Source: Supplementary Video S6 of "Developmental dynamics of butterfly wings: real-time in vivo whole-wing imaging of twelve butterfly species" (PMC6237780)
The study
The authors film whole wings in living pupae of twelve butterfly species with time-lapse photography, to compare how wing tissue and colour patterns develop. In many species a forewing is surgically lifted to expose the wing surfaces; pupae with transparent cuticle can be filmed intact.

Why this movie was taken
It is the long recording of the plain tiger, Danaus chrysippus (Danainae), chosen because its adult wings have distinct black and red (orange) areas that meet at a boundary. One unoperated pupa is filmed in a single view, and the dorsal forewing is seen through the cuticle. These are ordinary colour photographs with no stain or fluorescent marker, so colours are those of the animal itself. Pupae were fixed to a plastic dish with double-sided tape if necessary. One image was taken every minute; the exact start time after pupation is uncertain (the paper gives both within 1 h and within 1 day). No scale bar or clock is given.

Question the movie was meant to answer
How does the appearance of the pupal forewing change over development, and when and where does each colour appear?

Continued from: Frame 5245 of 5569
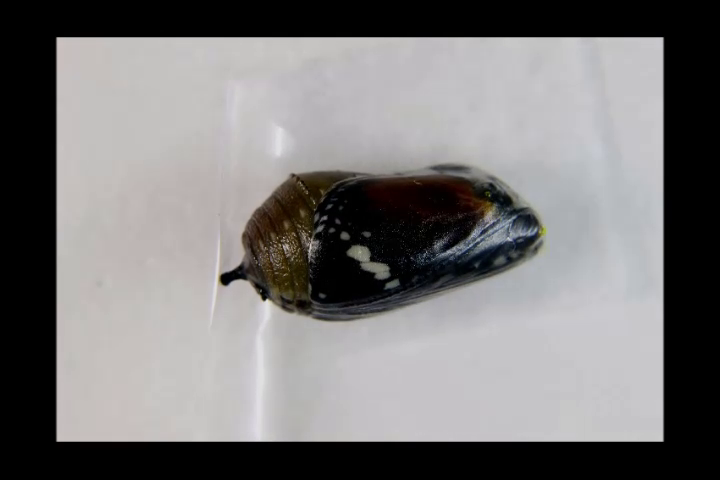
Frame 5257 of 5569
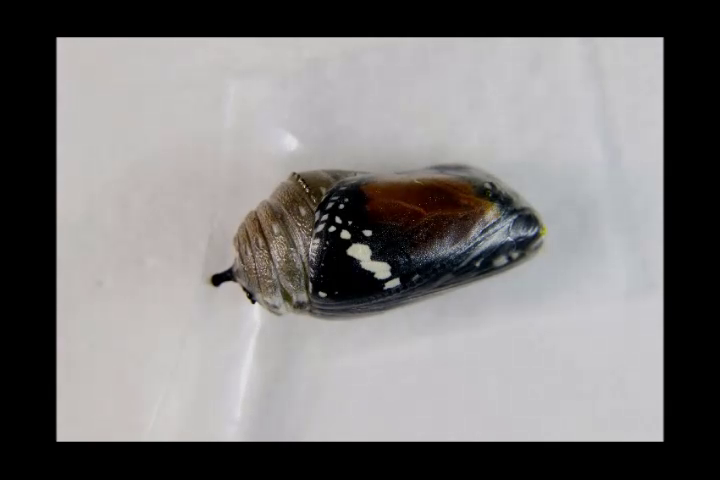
The adult is now stretching its abdomen inside the old case as air probably replaces fluid around it. Within 12 minutes, almost all in the last 10, the abdominal rings spread apart and the cremaster moves away from the head, while the head end stays in place. Muscle contraction, with air entering the tracheae and gut, probably provides the force, as in other insects before eclosion. The abdomen turns from olive-brown to silvery grey-beige, too fast for pigment turnover; air beneath its loosened cuticle would scatter light this way. A green ventral patch remains, perhaps where that gap is not yet filled.

The forewing brightens too: orange returns from near-black maroon, its veins reappear, and white spots gain crisp, angular edges. Air around and inside scales would restore scattering that fluid had suppressed. This revises my earlier reading: wet scales probably contributed to the orange field's darkening. The case has not visibly split.

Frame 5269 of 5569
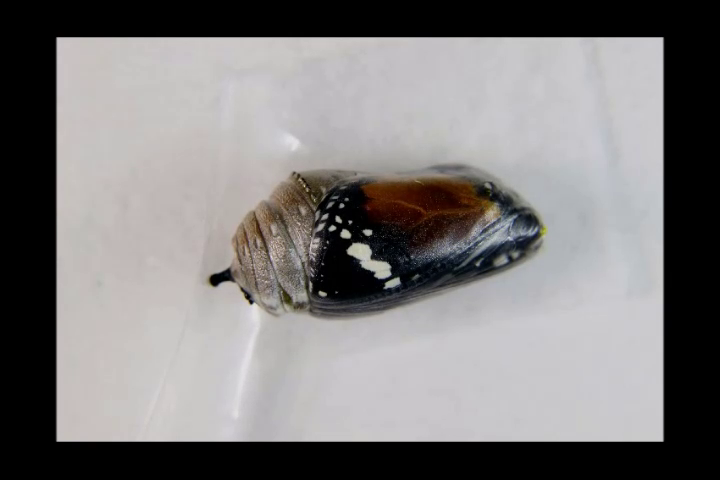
The adult holds its stretched abdomen while the silvering probably caused by air continues to spread beneath the old case. Over these 12 minutes the cremaster and rings move only slightly farther from the head, so the previous extension was mostly a short burst, now maintained or slowly advanced, probably by muscle tone and internal air pressure.

The abdomen goes on losing its olive cast. The rings next to the wing edge, which had lagged, turn silvery beige like those behind them, and the green ventral patch shrinks to a small remnant between rings. This supports my guess that the patch was where air had not yet replaced fluid, since colour is spreading into lagging areas with little further stretching. The region beneath the gold-and-black ridge is still greyish olive, so the change is not complete.

Forewing orange brightens slightly, as expected if its scales are still drying, but the pattern boundaries hold. The case remains unsplit.

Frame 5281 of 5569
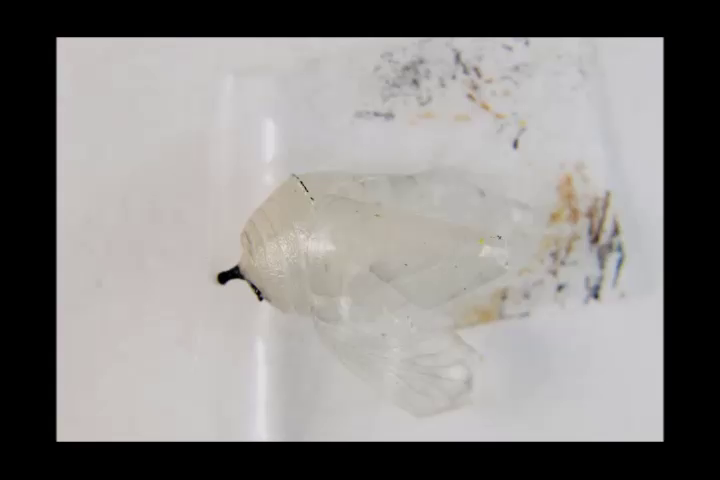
The adult has eclosed, leaving its shed pupal cuticle behind: the case was still closed at the start of these 12 minutes and is empty within about eight. Muscle contraction and swallowed air probably burst it along weak seams, although the exit itself is not shown. The ventral cover, with ribbed sheaths that probably held the appendages, now hangs open like a flap.

The shell is nearly colourless, so orange, black and white all belonged to the adult, and the green lay mostly inside, or in cuticle since digested. Only the cremaster, the ridge's black marks and a few specks keep dark pigment; the ridge's gold is gone, as expected if its layers were digested or dried. The cremaster has moved slightly back toward the head and the rings have closed up, supporting active stretching by the adult.

Black and orange fragments on the tape around the head end are probably scales, torn from their sockets as the adult struggled free; the amber smear could include meconium.

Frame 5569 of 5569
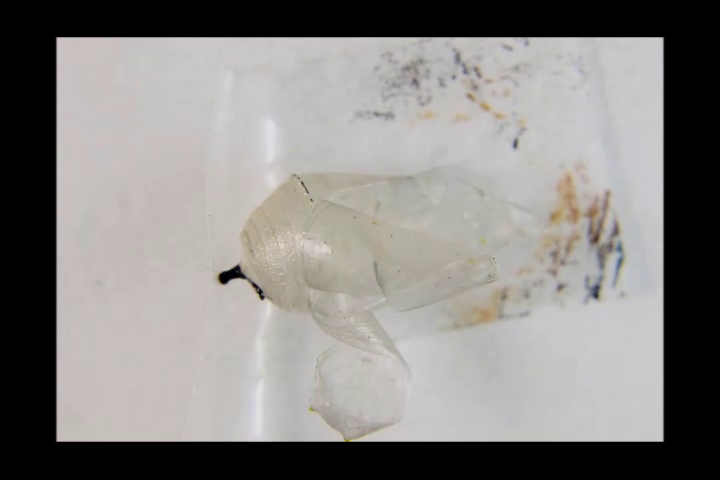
The adult has left its case, and the movie ends on a dead shell that changes shape briefly. Within about ten minutes the ventral flap, which had hung loosely toward the head, twists and folds back beneath the abdomen; it shifts a little more over the next half hour or so, and then the shell hardly moves. Thin, partly digested cuticle curling as it dries could do this, but such a quick fold could also be the departing adult pulling on the flap. The cremaster and abdominal rings hold their form, as expected of stiffer cuticle.

A slender black curve enters beside the case about two hours after eclosion, stays for roughly an hour, changes position and leaves. It is probably an antenna or leg of the adult, still close by and alive. Wing expansion happened out of view.

The whole record shows white elements outlined first, then orange and black filling locally in overlapping order. The pupa looked freshly formed at the start, yet reached eclosion about 88 counted hours later, whereas work with similar imaging gives most butterflies about 10,000 minutes, or 7 days [PMC8320941]. The real spacing of the photographs may be nearer two minutes, so the order is safer than my absolute times.

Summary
The plain tiger pupa rebuilds a larva into a butterfly while the forewing, a two-sheet epithelium, makes scales beneath the case. In the first hours the cuticle smoothed; mostly within about ten hours the head and wing turned milky jade, probably as endocuticle was added. The forewing then looked quiet until about 40–50 h, when it paled separately from the abdomen, probably because unpigmented scales scattered light. White elements were faintly outlined by about 56–62 h and sharpened until 80 h; appendages darkened over the same period. At 80–82 h orange appeared near the inner edge and black dashes at the margin, and between 82 and 83 h orange extended mid-wing and black filled the tip and closed the boundary. The black field darkened in a second step until it reached the recording's limit by about 86 h, while the abdomen pigmented later. At about 87.5 h the abdomen stretched and the body silvered, probably as air replaced fluid; the adult left the case by about 88 h. All times count one minute per frame. Most butterflies need about 10,000 minutes as pupae [PMC8320941], so hours here may be about half the true ones and the order is safer.

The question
The movie answers this partly. It shows clearly that the forewing passes from translucent green to pale and opaque, then to outlined white elements (faint between 3341 and 3733, sharp by 4777), rust near the inner edge with black marginal dashes and faint tip streaks (4921), mid-wing orange then adjacent black (4957), and a closed black field (4993). White stands out mainly because the wing around it dulls, so early change in future dark scales could mark the pattern as well as early maturation of white ones. Orange clearly precedes neighbouring black mid-wing, but the first orange and marginal black overlap too closely to rank. From about 5131 most of the black field is at the darkest recordable value, so the end of melanization cannot be timed. The case, fluid and underlying tissue alter apparent colour, and single scales are unresolved. This is one animal with an uncertain start age and frame interval, so absolute timing remains weak.

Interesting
1. The inner orange patch had a fairly sharp outer edge before black filled up to it (4921–4993), and white elements were outlined many hours earlier. Scale fates were probably fixed earlier, with a shared late trigger for melanin. I am fairly confident of the sequence, less of the trigger. Stain staged wings for Optix and melanin enzymes; inject 20-hydroxyecdysone to see whether blackening is delayed.

2. Orange filled in vein-separated patches, and the tip darkened first between veins. Vein compartments may set precursor supply or scale maturation; overlying veins could also mask colour. Confidence is moderate. Film lifted wings at higher magnification, and disrupt veins locally.

3. Blue and green light were lost from wing tip, then orange field, then hinge (5081–5161), before orange brightened again as the abdomen stretched and silvered within minutes (5245–5257). The ridge's gold also faded before eclosion. Late pigment, clearing fluid, drying scales and digested or dehydrated cuticle could explain these. The changes are clear; the causes are guesses. Measure reflectance of wet and dry scales, extract pigment at each step, rehydrate shed cuticle, section gold cuticle by electron microscopy, and track internal air by micro-CT.

